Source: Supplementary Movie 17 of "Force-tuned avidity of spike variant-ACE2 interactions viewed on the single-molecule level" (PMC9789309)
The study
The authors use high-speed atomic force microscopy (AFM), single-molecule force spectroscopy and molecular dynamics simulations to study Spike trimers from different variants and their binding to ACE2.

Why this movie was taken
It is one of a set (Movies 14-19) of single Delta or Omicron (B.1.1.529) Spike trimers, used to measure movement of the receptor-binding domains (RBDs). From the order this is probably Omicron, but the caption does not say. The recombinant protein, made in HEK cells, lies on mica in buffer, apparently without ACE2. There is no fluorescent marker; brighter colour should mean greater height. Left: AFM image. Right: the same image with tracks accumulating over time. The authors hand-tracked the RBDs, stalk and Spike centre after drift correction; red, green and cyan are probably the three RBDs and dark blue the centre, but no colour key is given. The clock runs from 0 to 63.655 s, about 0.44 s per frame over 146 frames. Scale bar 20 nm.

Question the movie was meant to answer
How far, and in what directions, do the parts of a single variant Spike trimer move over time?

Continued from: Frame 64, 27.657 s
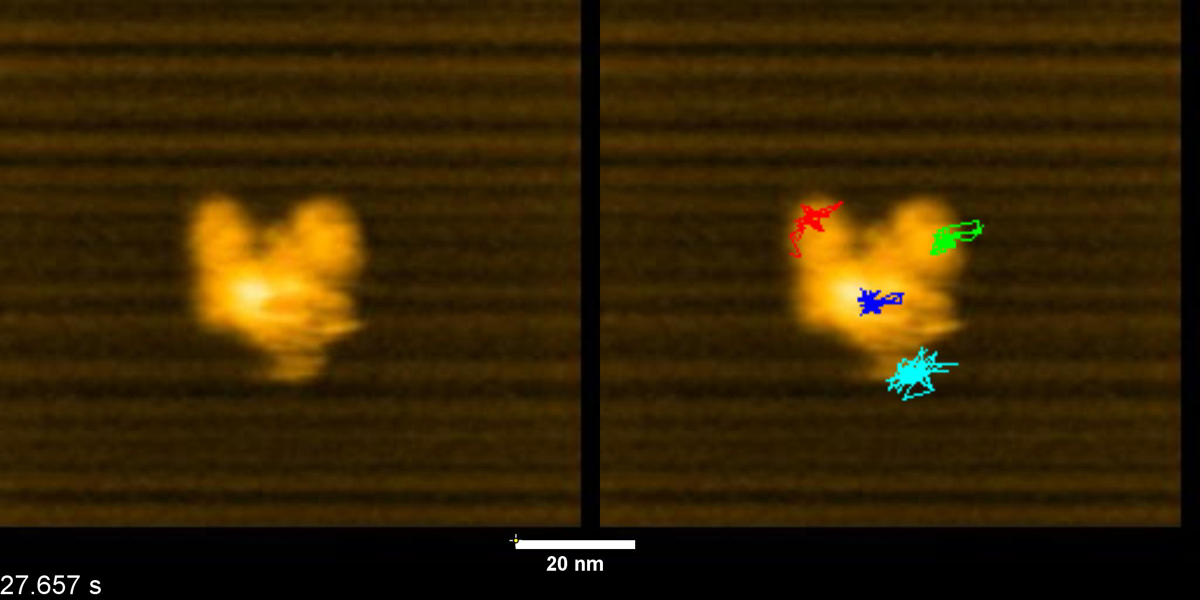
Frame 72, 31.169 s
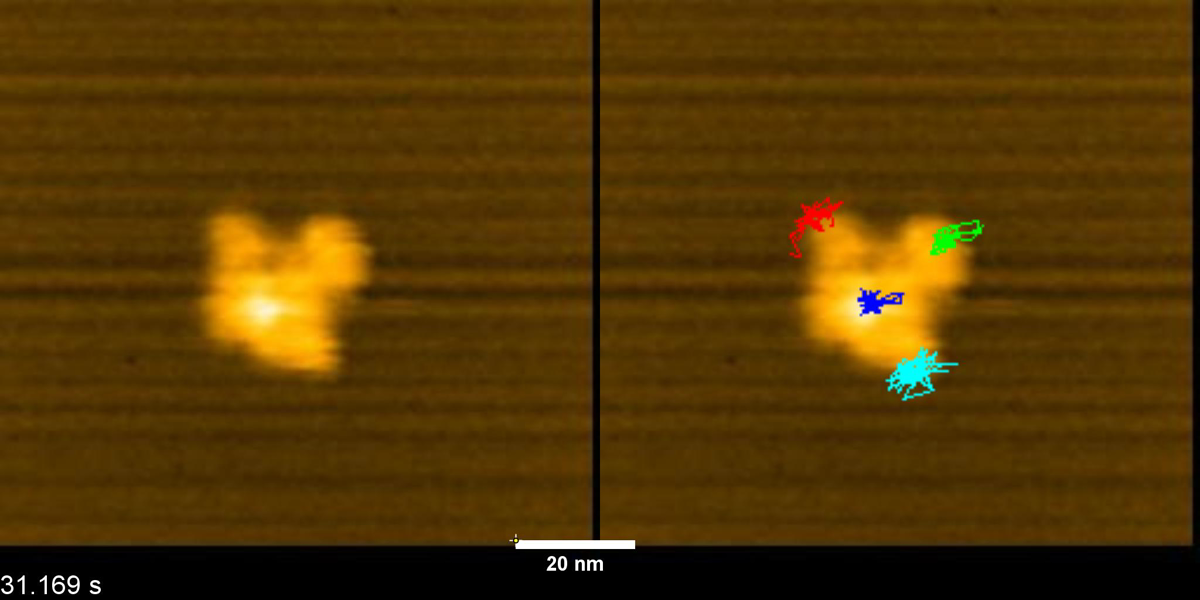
The cyan-tracked arm switches between a loose state and a held state, still tethered to the trimer. At 28.1 s it packs the notch into a nearly solid mass against the green arm, while its end breaks into scan-line streaks and a faint patch about 17 nm from the core peak. It is still frayed at 28.97 s, but by 29.4 s it is a solid lobe beside a clean notch, then a tapered wedge at 29.85 s. It streaks again at 30.7 s and re-forms at 31.2 s, its end turned several nanometres toward the green arm.

The notch empties as the arm fills out, and the green arm remains a round lobe, favouring one segment moving between two sites over loose material on the green flank. The states last only one to a few scans, so their timing is close to the resolution limit. Weak mica contacts that break and re-form could set it. So could RBD up-down switching, which FRET finds at roughly two to four times a second on other Spike ectodomains (PMC8963877). Tip pushing is still possible.

The red–green cleft also becomes 2–3 nm shallower by 30.7 s as the red arm broadens, perhaps S1 relaxing inward. The peak remains near the red arm's base, and the tracks hardly register the switching.

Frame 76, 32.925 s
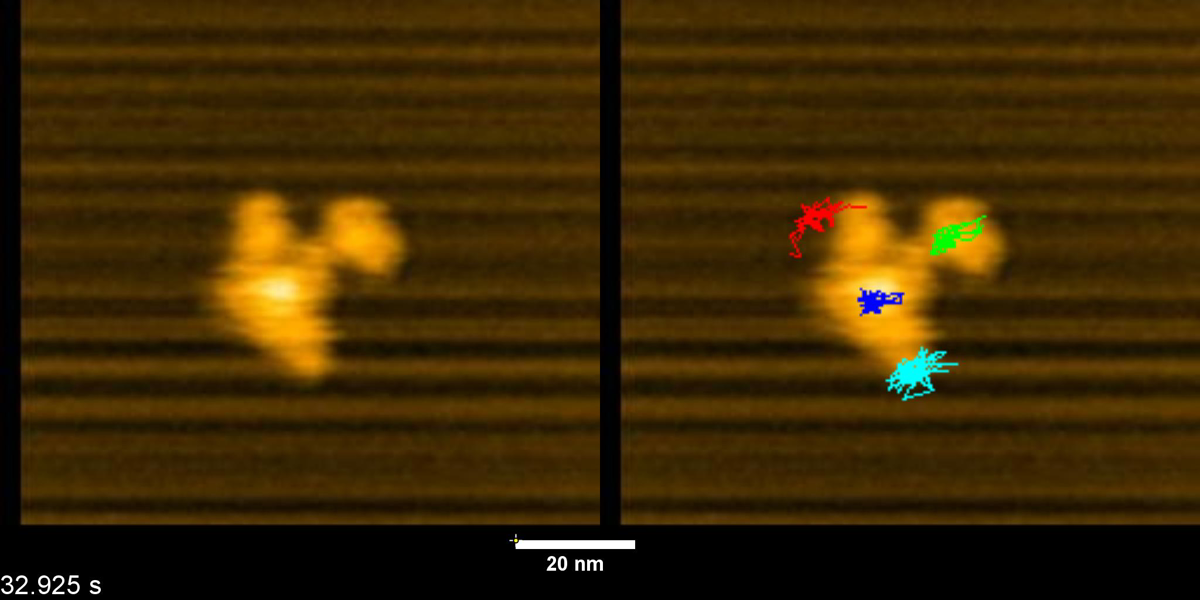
The trimer opens up on the green-tracked side. This arm goes from a broad shoulder, merged with the core and the cyan arm's base, to a round lobe on a narrow neck, its centre about 2 nm further from the core peak. The red–green cleft deepens again by about 3 nm, reversing the earlier shallowing. The lobe is about 13 nm across, large for one RBD even allowing for tip broadening, so it may be much of an S1 subunit splaying out on a flexible connection.

The red arm meanwhile tilts by roughly 15 degrees toward the cleft as seen from the peak, and the core's flank beside it draws out into a ragged point from 32.0 s. The rearrangement therefore reaches the core as well as the green arm, although the first streak on that flank runs on over bare mica and is partly scan-line error.

The cyan-tracked arm loosens first. At 31.6 s its wedge points toward the green arm, with a faint patch again about 19 nm from the peak; at 32.0 s its end is cut into separate scan-line slices. By 32.5 s it is a solid, narrow wedge turned away from the green arm, and it stays so. Material bridging the two arms probably left with it, though tip pushing could also have separated them.

The red track extends about 4 nm, but more than half of this is the whole trimer shifting with the image border. The tracked panel at 32.5 s shows a different scan and cannot support the motion there.

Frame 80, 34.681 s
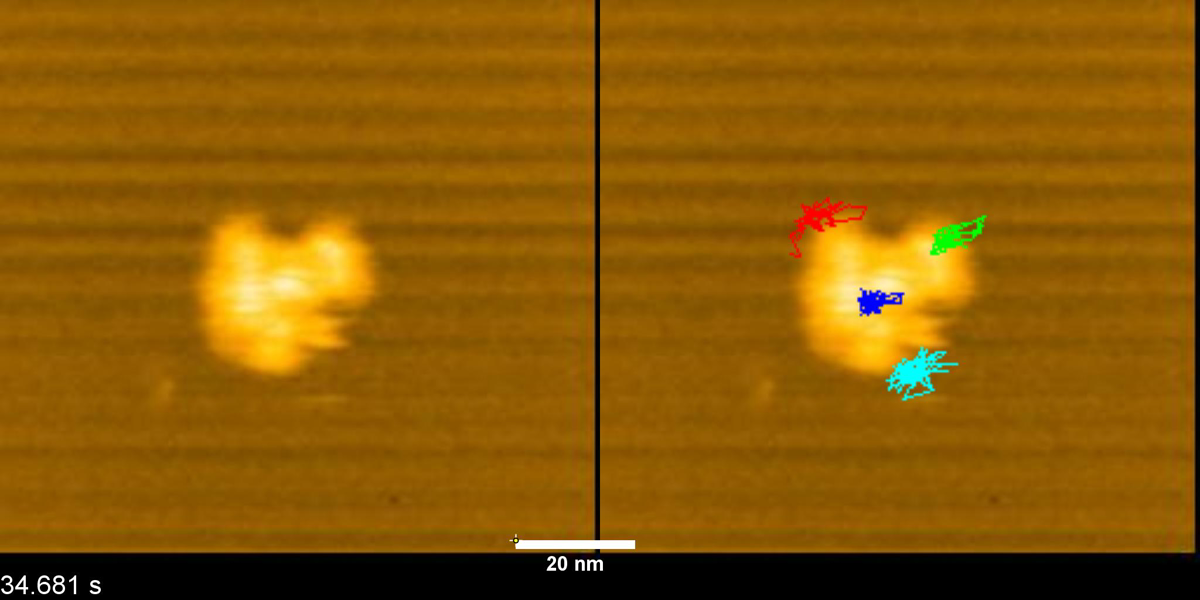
The trimer reverses its recent opening and becomes compact, with the green-tracked arm drawn back against the core. The cyan-tracked arm, a wedge with a small end lobe at 33.4 s, breaks into scan-line streaks toward the green side at 33.8 s while the red arm broadens. The green lobe, nearly cut off then, has merged with the core by 34.2 s, and the red–green cleft is about 3 nm shallower. The arm ends stay about as far apart, so S1 material probably settled into the gap rather than the arms swinging together.

The cyan wedge re-forms at 34.2 s, then becomes a blunt mass with a ragged spur toward the green arm. Faint streaks about 20 nm from the peak match its earlier maximum reach, supporting a tethered segment.

By 34.7 s tall material extends toward the green arm, perhaps S1 over the core, but a raised height display exaggerates the trimer's bulk. The common leftward shift is mostly drift correction.

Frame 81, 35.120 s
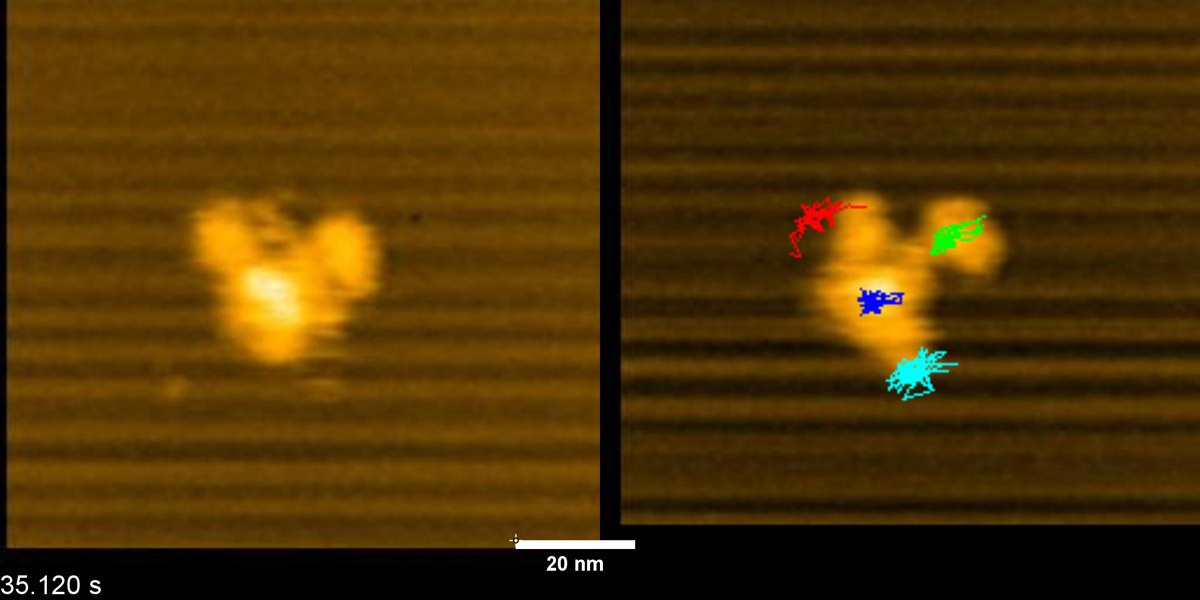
The trimer opens again within one scan, so its compaction was brief and reversible and did not become a lasting closed form. The red and green arms are once more separate round lobes, their centres roughly 3-4 nm further apart, and the green one sits on a narrow neck. The height display is lower now, so part of the earlier merging was display, as suspected.

Low, ragged material stacked along the scan lines occupies the cleft between the two arms. This is probably an S1 segment left mobile as the arms part, as at 18.4 s, though tip pushing could look the same.

The cyan-tracked arm is a blunt stub about 12 nm from the peak. Its spur has dissolved into streaks on the green-arm side, with faint ones about 18 nm out, within its earlier reach. The peak has gathered back over the core, which fits S2 remaining anchored.

The tracked panel again shows a different scan, so it cannot confirm these changes.

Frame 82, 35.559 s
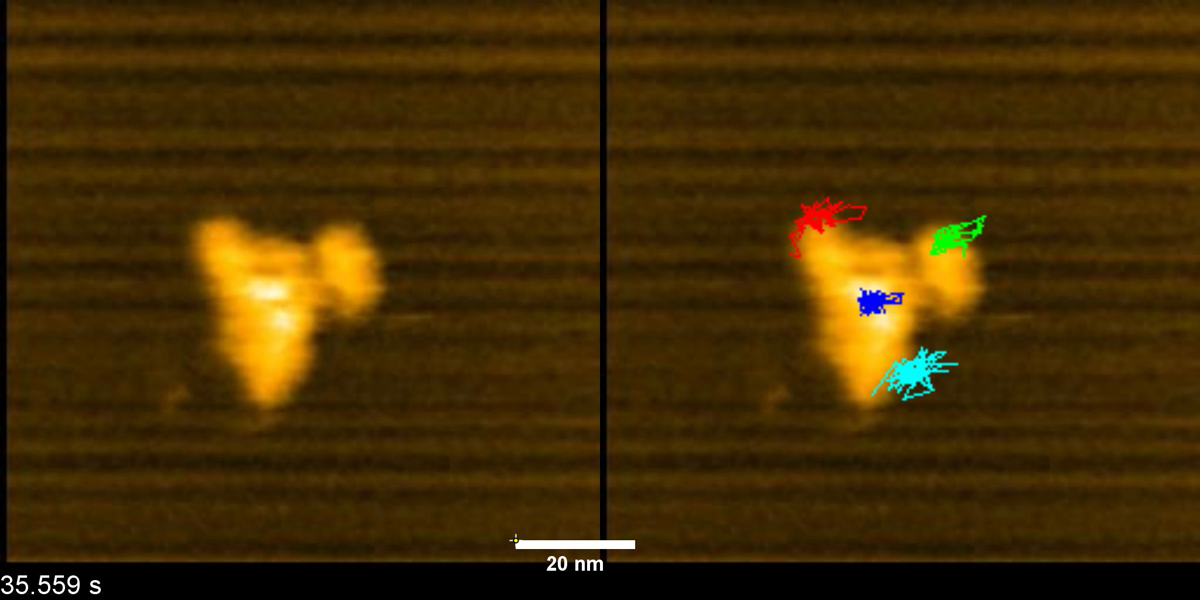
The trimer's loose parts settle within one scan. The cyan-tracked arm goes from a blunt stub to a solid, tapered finger, its tip moving from about 12 nm to 17-19 nm from the core. It points away from the green arm, and the notch between them clears of streaks. The finger nearly matches the earlier maximum reach, so the tethered segment has probably caught on mica while extended. The tallest material also stretches toward this arm, perhaps a domain aligning with it. For once the cyan track records the move, extending about 6 nm.

The ragged material in the red–green cleft is now a smooth shoulder joined to the core and red arm, so the mobile S1 segment probably packed down there rather than detaching. The green lobe stays apart behind a narrow groove, joined only by a thin neck, so filling the cleft did not bring it back. Its own downward shift is largely drift correction, as the image border moves 2 nm the same way. Release of tip disturbance could also explain the settling.

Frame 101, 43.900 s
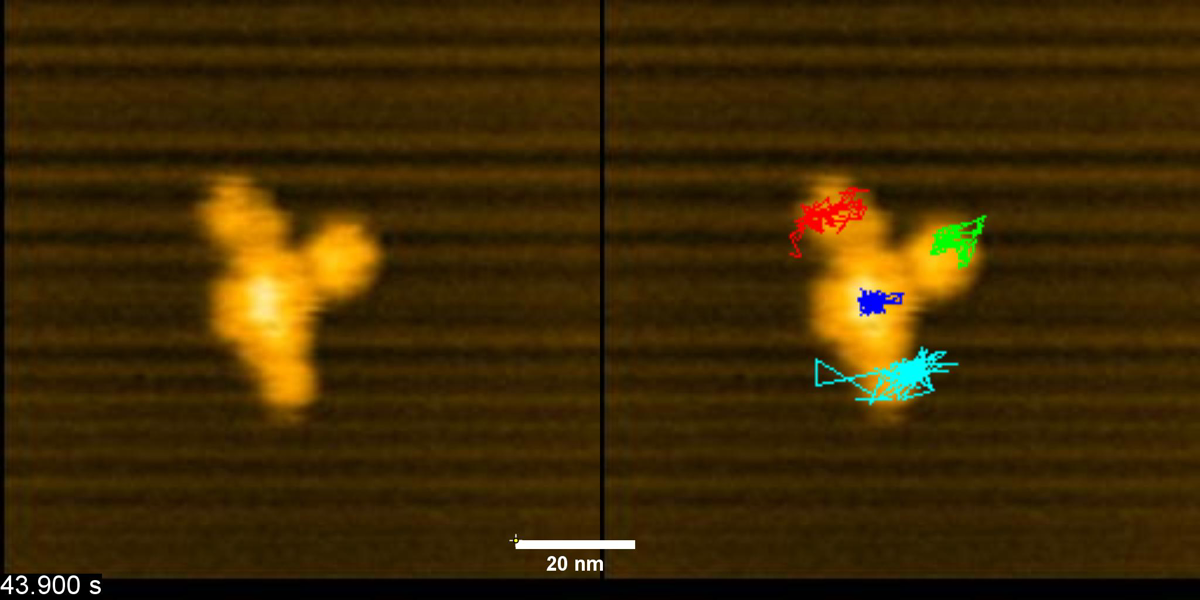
The trimer's cyan-tracked segment first crosses to the opposite flank, then shuttles back and forth while the trimer keeps its parts. At 36.0-36.4 s the straight finger is gone and a broad lobe sits on the red-side flank, its tip 16-17 nm from the peak. The cyan track follows it about 10 nm, so this is a resolved swing. By 36.9 s streaks are back in the green-side notch, and at 37.3 s a hook-shaped lobe lies there.

Held and loose states then alternate within a scan or two. The arm is solid with a distal lobe at 38.6-39.1 s, streaked with a separate patch at 39.5-40.0 s, a straight finger about 20 nm long at 40.4 s, streaked at 40.8-41.3 s and a finger again at 41.7 s. At 42.1 s its end looks detached, but from 42.6 s it is a continuous finger through 43.9 s, its longest hold here. Repeated recovery supports a tethered segment, RBD arm or stalk, rather than shedding. Such an arc fits a flexible joint near the core, with mica probably catching the segment at several places and the tip perhaps pushing it.

The red arm also loosens, fraying at 36.9, 40.0 and 42.1 s. From 42.6 s it is a distinct lobe reaching about 21-22 nm from the peak, some 4-5 nm further than before, and the shoulder in the red–green cleft is gone, so S1 material packed there may have moved into this arm. The core stays compact.

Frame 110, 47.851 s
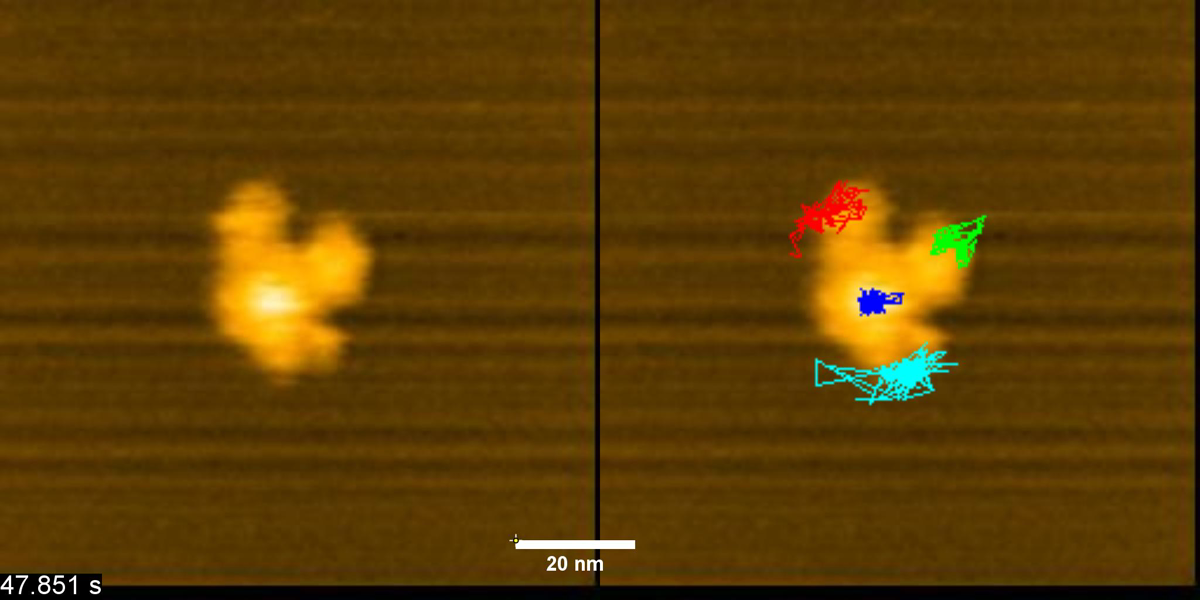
The cyan-tracked arm loses its hold on mica and sweeps its wide arc a second time. The finger frays by 44.3 s, breaks into streaks toward the green arm at 44.8 s and becomes two thin prongs in the notch at 45.2 s. At 45.7 s the notch is clean and a ragged lobe appears on the opposite, red-side flank, where the segment stood at 36.0-36.4 s, with a faint patch about 18 nm from the peak. The cyan track steps there too. By 46.1 s the arm is a straight finger about 20 nm long, at 46.5 s streaks are back on the green side, and at 47.9 s a solid stub points that way. A tethered segment swinging under the core, RBD arm or stalk, fits best, though tip pushing could contribute. Two visits to the same flank make a separate flank segment less likely.

The red arm is no longer steady either. It frays at 44.3 s, re-forms, breaks into streaks at 47.0 s, and by 47.4 s is a slender arm tilted toward the cleft, bringing its lobe about 4 nm closer to the green one. This hints at flexible S1 that lets go of mica and lands in a new place. The raised height display at 47.9 s exaggerates the arms' merging with the core. The peak stays compact.

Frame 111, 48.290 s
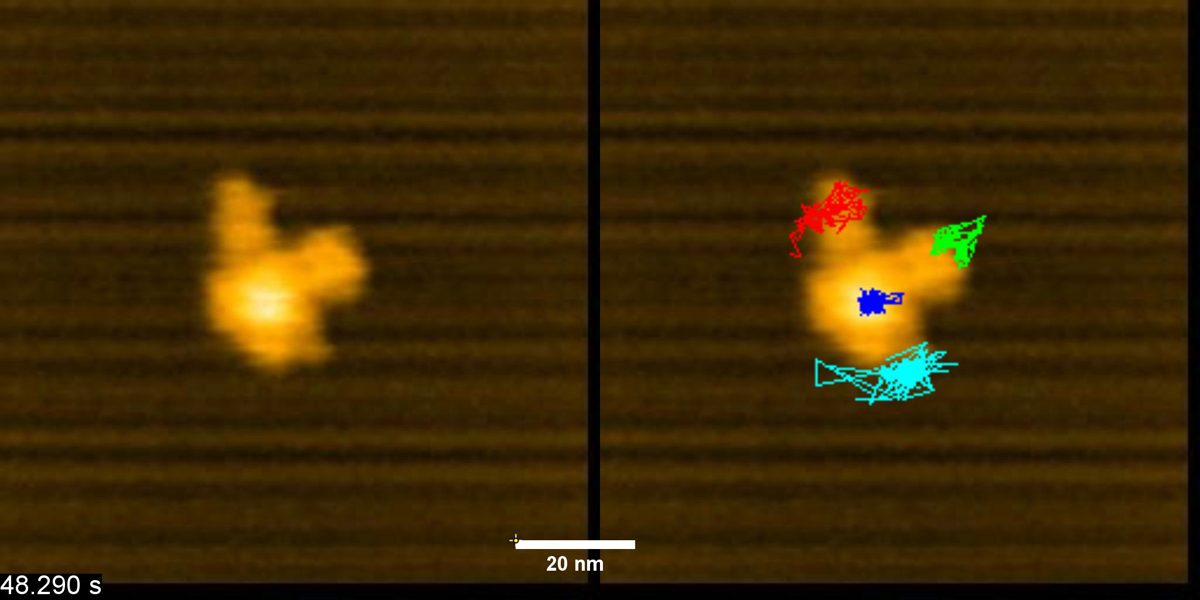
The trimer reverses its recent inward lean, as the red-tracked arm swings away from the green arm and becomes slender again. Measured from the core peak, its end moves roughly 2 nm outward and 1-2 nm away from the cleft, narrowing from about 13 to 10 nm, while the green lobe stays put, so the red arm alone reopens the cleft. This fits an S1 segment on a flexible connection, probably letting go of one mica contact and catching another, though the tip could have pushed it. The lower height display exaggerates the thinning but not the change in direction.

The cyan-tracked arm is drawn in rather than extended, its stub reaching about 11 nm from the peak instead of 14, and the notch toward the green arm opens wider. It probably lies partly under or against the core; its faint end may simply be lost in the display change. The cyan track agrees, adding a short segment on the side nearest the core, beyond its earlier range.

The peak stays compact, consistent with an anchored S2. The common 1 nm shift is drift correction.

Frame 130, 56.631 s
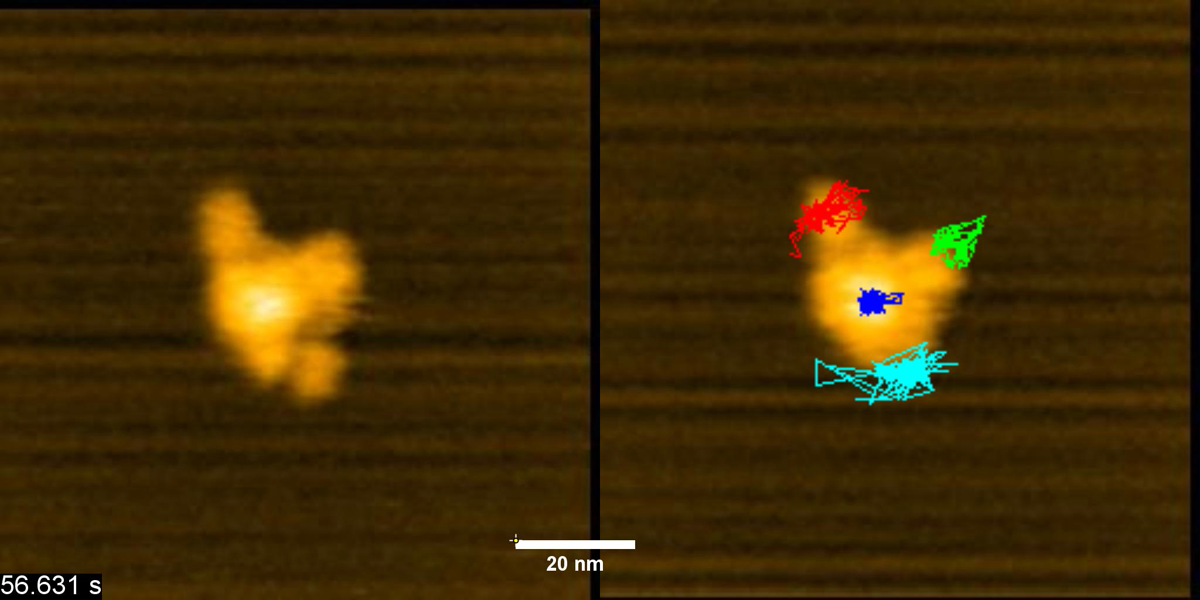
The trimer closes into a compact form that lasts about three seconds, then releases its mobile cyan-tracked segment. Smooth material first fills the notch between the core and green arm at 49.6 s. At 50.05 s it opens for one scan into two frayed prongs reaching about 18 nm from the peak, then fills again. From 50.5 to 53.6 s the flank stays smooth in every scan, unlike the earlier streaked fillings. The segment has probably packed against S1 there, held by protein contacts, mica or both. The green arm reaches 2-4 nm less from the peak than it did before 47 s, so it too is drawn in.

At 54.0 s this flank frays along the scan lines. By 54.4 s the notch is open, and a rounded lobe sits beside the core's lower end, its far edge about 18 nm from the peak, within the usual reach. It stays through 56.6 s, behind a narrow groove. About 9 nm wide with tip broadening, it could be one folded domain, perhaps an RBD on a flexible linker, though a stalk segment or tip-dragged part remains possible.

The red arm shortens to an outward-leaning knob at 50.5 s, then extends again, still tilted away from the green arm. The peak stays compact, consistent with an anchored S2. The lobe's site lies in the area the cyan track already covers, so the tracks cannot show the release.

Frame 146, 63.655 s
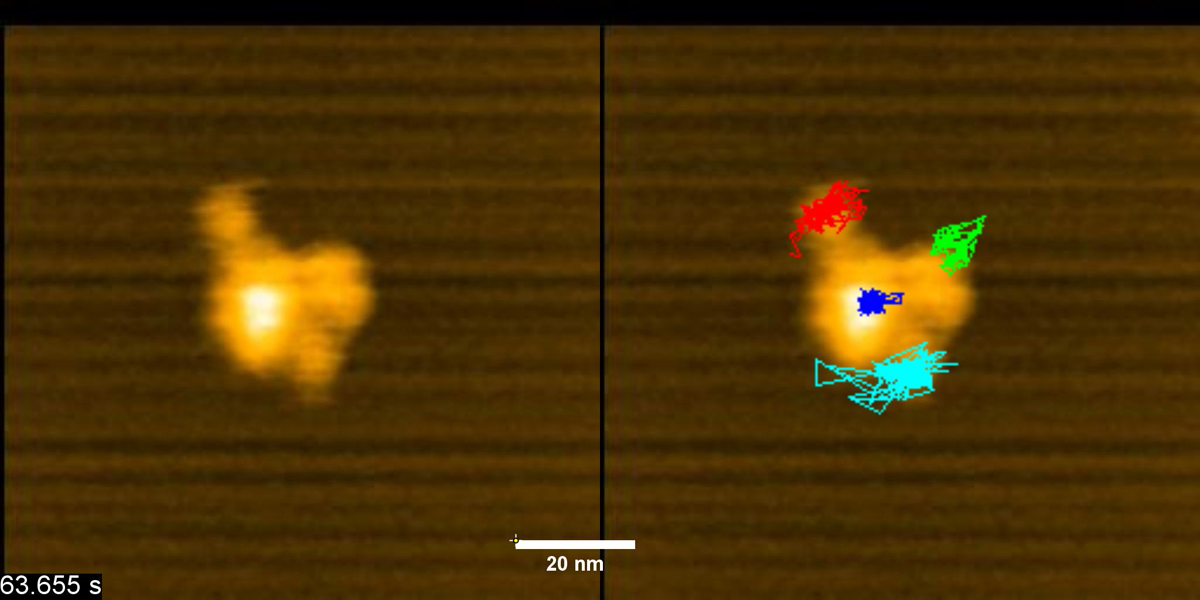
The trimer's cyan-tracked segment swings through a wide arc but stays attached, ending beside the green arm. By 57.9 s the rounded lobe has dissolved into streaks in the notch and a faint patch. At 58.8 s a solid wedge points away from the green arm, about 20 nm from the peak; by 60.1 s its end lies roughly 12 nm back toward the green side as a hook. The end lobe then reappears on a narrow neck at 62.3 s, supporting a folded domain on a flexible linker, RBD or stalk. By 63.7 s it borders the green arm behind a shallow groove, probably in another mica-held position, though tip pushing could contribute.

The red arm thins to a knob with a frayed end, perhaps loosening, while the peak remains over the core, consistent with anchored S2.

The cyan track now extends toward the 58.8 s position, so it partly records this swing. Its overall spread is widest and the core's smallest, matching flexible outer parts around a steadier centre, but mica and tip prevent reading these distances as free RBD hinging.

